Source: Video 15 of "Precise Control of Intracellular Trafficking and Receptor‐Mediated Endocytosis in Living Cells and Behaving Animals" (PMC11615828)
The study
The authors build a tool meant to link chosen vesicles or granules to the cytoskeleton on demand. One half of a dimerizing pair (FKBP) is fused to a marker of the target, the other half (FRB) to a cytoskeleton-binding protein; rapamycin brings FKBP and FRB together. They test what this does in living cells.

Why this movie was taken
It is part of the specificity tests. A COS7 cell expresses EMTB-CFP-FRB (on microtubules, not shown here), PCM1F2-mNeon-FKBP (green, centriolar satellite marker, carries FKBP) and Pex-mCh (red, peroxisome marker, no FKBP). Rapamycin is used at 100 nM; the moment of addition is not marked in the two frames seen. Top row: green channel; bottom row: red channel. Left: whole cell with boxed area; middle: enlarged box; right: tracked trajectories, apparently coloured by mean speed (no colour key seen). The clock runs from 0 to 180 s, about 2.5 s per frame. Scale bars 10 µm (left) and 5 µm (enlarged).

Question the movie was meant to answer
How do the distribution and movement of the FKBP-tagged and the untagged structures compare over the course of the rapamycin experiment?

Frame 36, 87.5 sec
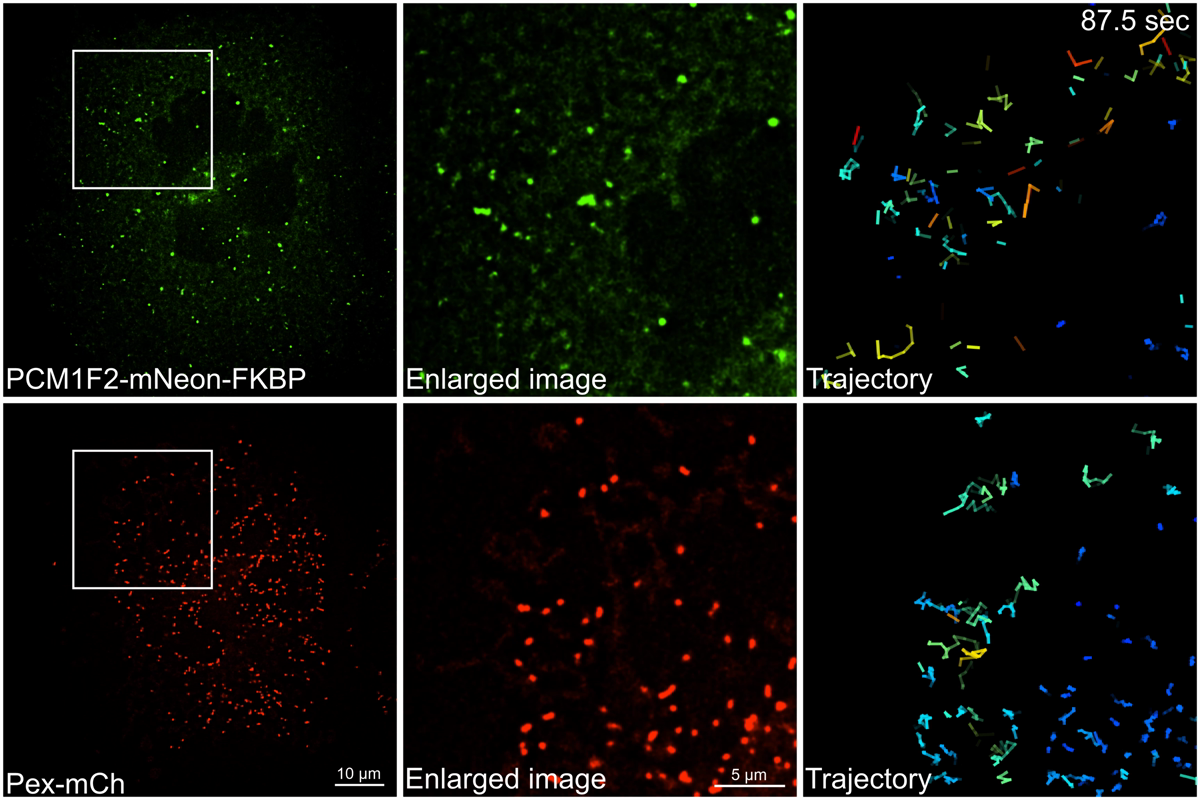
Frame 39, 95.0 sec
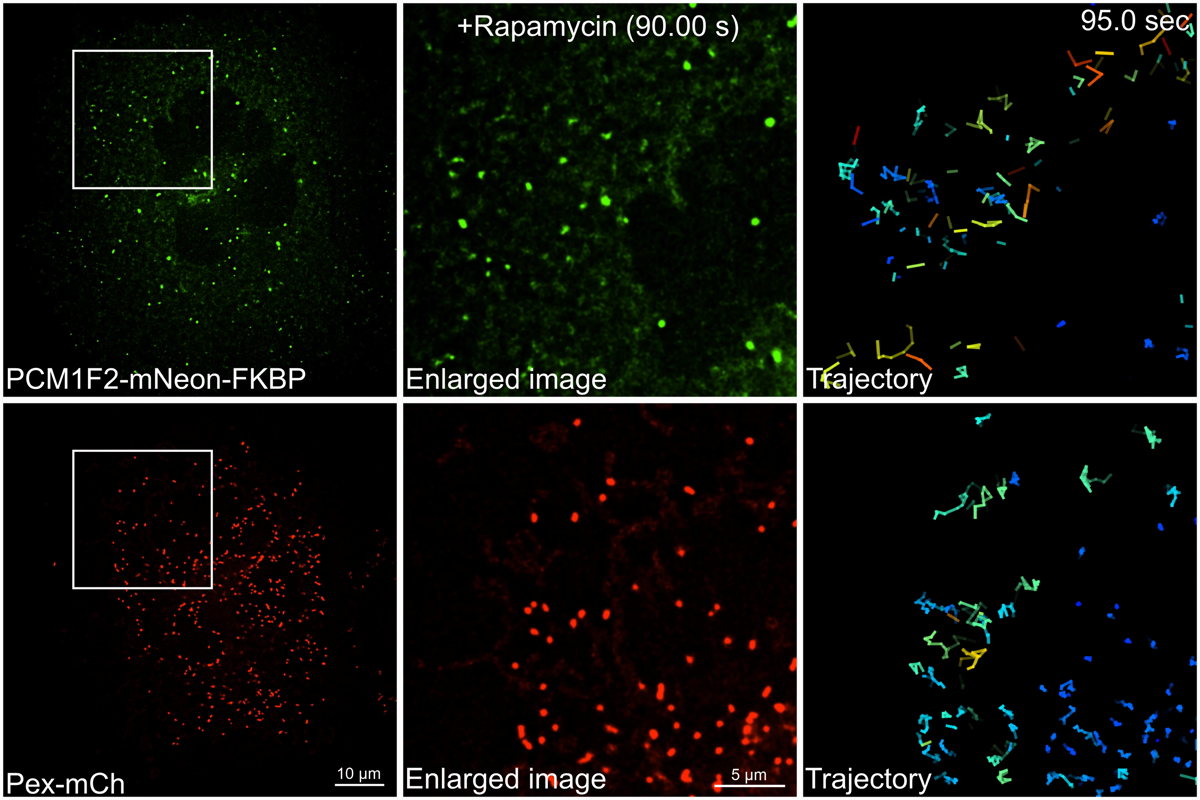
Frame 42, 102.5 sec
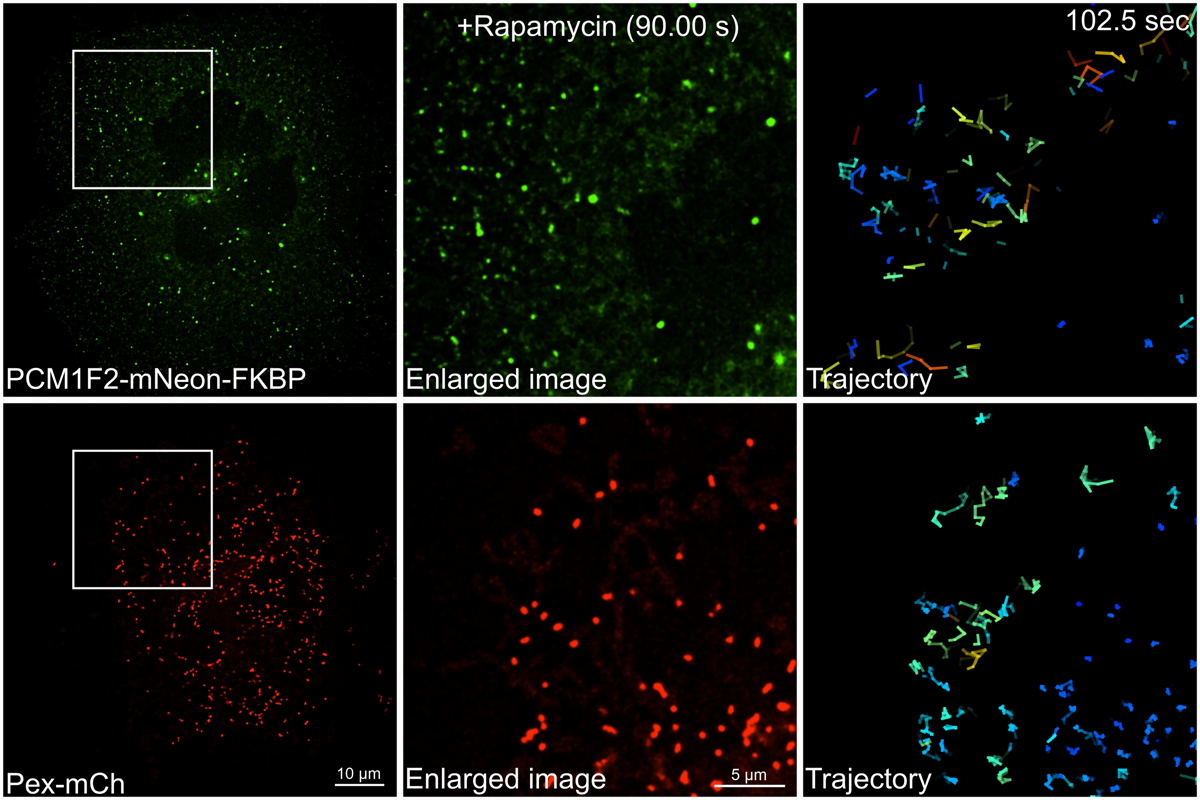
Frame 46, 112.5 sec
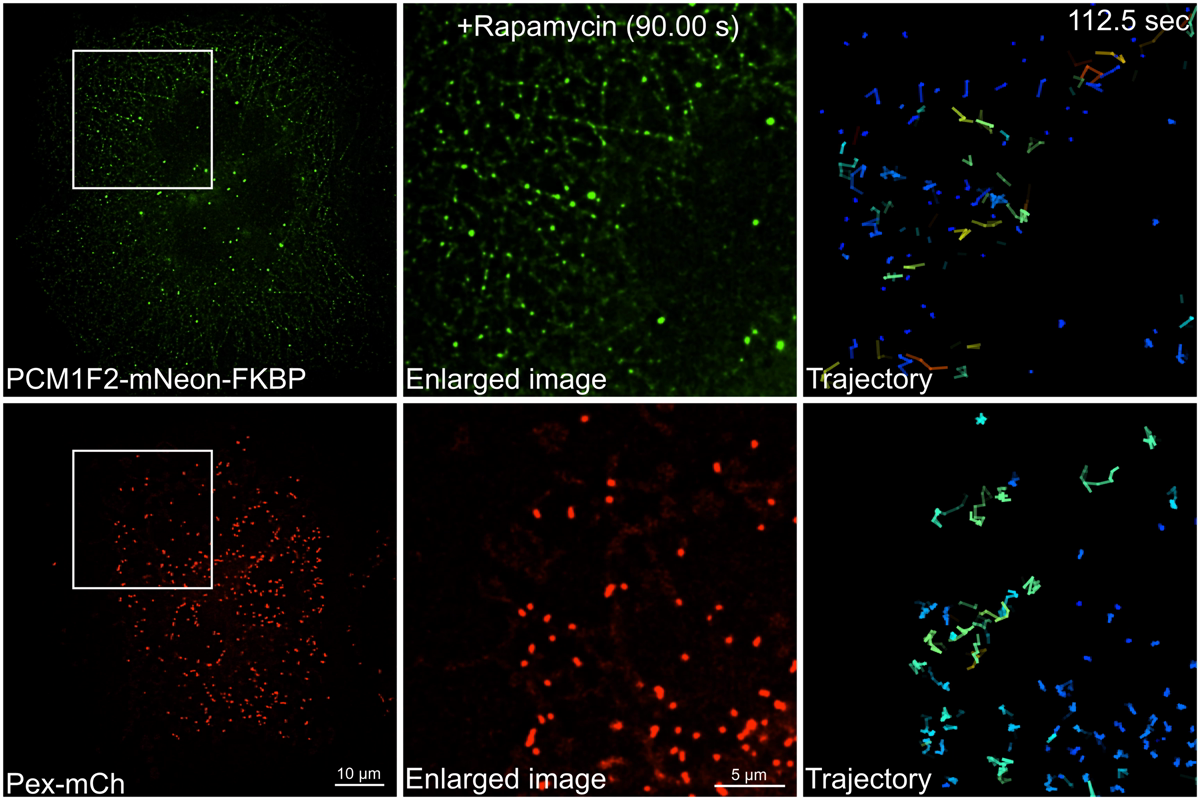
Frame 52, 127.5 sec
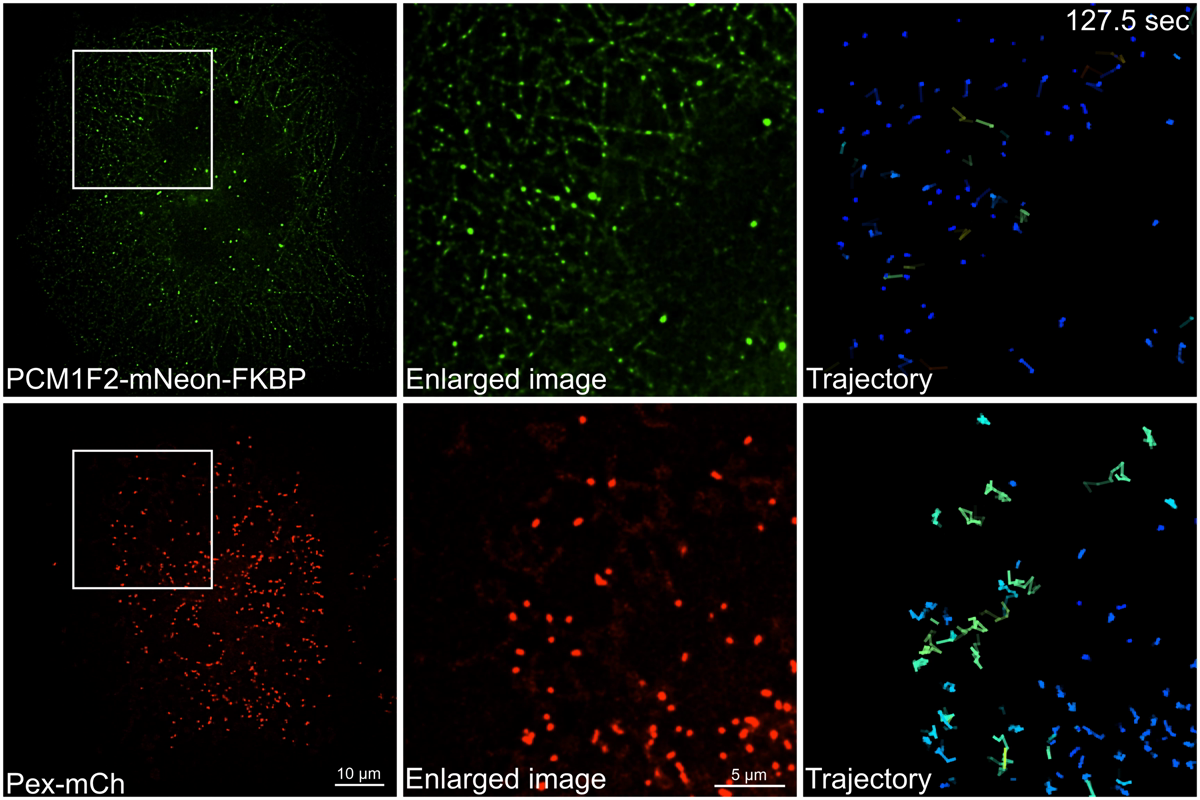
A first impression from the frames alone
Pericentrosomal PCM1F2 pool loses signal as the periphery gains it. Seen: the bright central cluster weakens as filaments appear farther out. The notes put the loss at about a quarter, with the whole-cell total unchanged. EMTB has no motor activity, so a tether should hold granules where they lie and not export them. Inference: PCM1F2 exchanges between the central pool and cytosol within seconds and is trapped on peripheral microtubules, or the incoming supply is cut off while outflow continues. Either would make the centrosomal pool depend on continuous exchange.

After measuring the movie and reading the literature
Tethering to microtubules drains protein from cell centre
In both of two cells measured, switching on a microtubule tether shifted a centriolar-satellite protein fragment from the cell centre toward the edge within about ten seconds and its moving granules dimmed, as expected if loosely held protein is captured wherever microtubules offer a new binding site.

What cannot be tested comes first: there is no photoactivation, z-stack, raw data or centrosome marker, so the cause remains inference.

The first reader saw the bright PCM1F2 cluster between the nuclei weaken as filaments appeared farther out. That is correct. The central box loses 25%, the brightest central area 35%, the outer zone gains about 29%, and the panel total moves 2%. The step starts near frame 42, about 12 s after the mark, and is mostly over by frame 46. The peroxisome channel shows no drift or blur. The shift occurs in 2 of 2 measurable PCM1F2 cells: in Video 16 the centre falls to 0.80 and the edge rises to 1.13-1.27.

The emphasis on a centrosomal pool is too narrow. The whole perinuclear cytoplasm dims with the cluster. Free mNeon-FKBP, which has no satellite targeting, moves the same way (Video 3: centre 0.80, edge 1.25-1.30). Two membrane-bound markers do not: TGN38 in Video 17 stays within 0.97-1.04 in every zone although its vesicles are trapped, and LAMP1 shows no outward shift. A soluble protein fills the cytoplasm, which is thickest near the nucleus, until it is caught; then it takes the shape of the microtubule array. No motor or cut-off supply is required.

Something more may be happening. Individually followed granules fall to 0.71 across the event in the main cell (n=70) and to 0.89 in Video 16 (n=66), against 0.97-0.99 before. Peroxisomes in the same movie (1.00) and trapped TGN38 vesicles (0.99-1.01) do not dim. So neither illumination nor trapping itself explains it, and partial exchange of the granule-bound fragment is a fair reading. Against a strong version: the two cells differ threefold, large central granules in Video 16 persist, static spots in the main cell sometimes dim, bright and dim granules lose the same fraction as rescaling would give, and the images are deconvolved. Fig S17a also shows a treated cell with a bright central PCM1F2 cluster, which speaks against a general dependence of that pool on continuous exchange.

The source paper reports speed for PCM1F2 and trapping of the bare tag; I found no report of this redistribution. The nearest other work, PMC7326281, removed PCM1 from the centrosome with a motor over minutes to hours. What is left as new is a motor-free central loss in seconds, with granule dimming, in two cells expressing a PCM1 construct; endogenous PCM1 was not followed.

Verdict: observation real; fast capture of exchangeable protein likely; exchange from granules possible; dependence of the centrosomal pool unproven.

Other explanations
(1) Processing: frames are deconvolved and may be equalised. For: bright and dim granules lose the same fraction (0.70, 0.73), and some static spots dim. Against: peroxisomes in the same movie and TGN38 vesicles in Video 17 keep 0.99-1.01 across the event; nuclear-area background rises slightly. Video 17 forms fewer filaments from haze, so it is not a perfect control. Main cause of redistribution 0.05; sizeable part of granule dimming 0.35.
(2) Focus shift: green f38 is disturbed, and red did not register it, so a small green-only shift is possible; but the lasting step starts at f42 and recurs in Video 16 and in free FKBP, not in TGN38. 0.05.
(3) Inward supply cut off while outflow continues: predicts a lag and a loss confined to the cluster; haze and edge change together instead. The later decline of the fixed core (42 to 34) would fit, but the adaptive measure is flat (51.6 to 50.5). 0.05.
(4) Granules exported by motors: contradicted by immobilisation. 0.01.
(5) Bleaching: abrupt step with peripheral gain. 0.01.

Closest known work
PMC11615828 (source, opened): free mNeon-FKBP trapped on the same microtubules within seconds; same chemistry, no satellite targeting.
PMC7326281 (opened, keyword passages), nearest on satellites: rapamycin sends GFP-PCM1-FKBP out with Kif5b; endogenous pericentrosomal PCM1 falls to 0.3 at 6 h. Same acute redistribution and central loss; differs by motor transport of granules, over minutes to hours. It leaves open whether satellites exchange material with the centrosome by transport or diffusion. Left as new: loss with a motor-free tether within about 10 s, with dimming of individual granules, in 2 cells.
PMC5219025 (opened, keyword passages): review on satellite movement and dynein; no exchange rate in the passages read.
PMC6627235, PMC9998092, PMC4772974: title and abstract opening only. Searches on FRAP and exchange gave no direct PCM1 turnover measurement; this is a limited search, not proof of absence.

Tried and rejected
Fixed core mask: biased to pre-rapamycin bright pixels, replaced by adaptive and radial measures. First LAMP1 radial profile: its centre had fallen on the text label; discarded and redone. Stationary-spot brightness: confounded by movement, replaced by tracking with pre/post controls and by other-channel and other-movie controls. Video 4 colour subtraction: unusable. EMTB itself is not in this movie, so predicting the final pattern pixel by pixel could not be done.

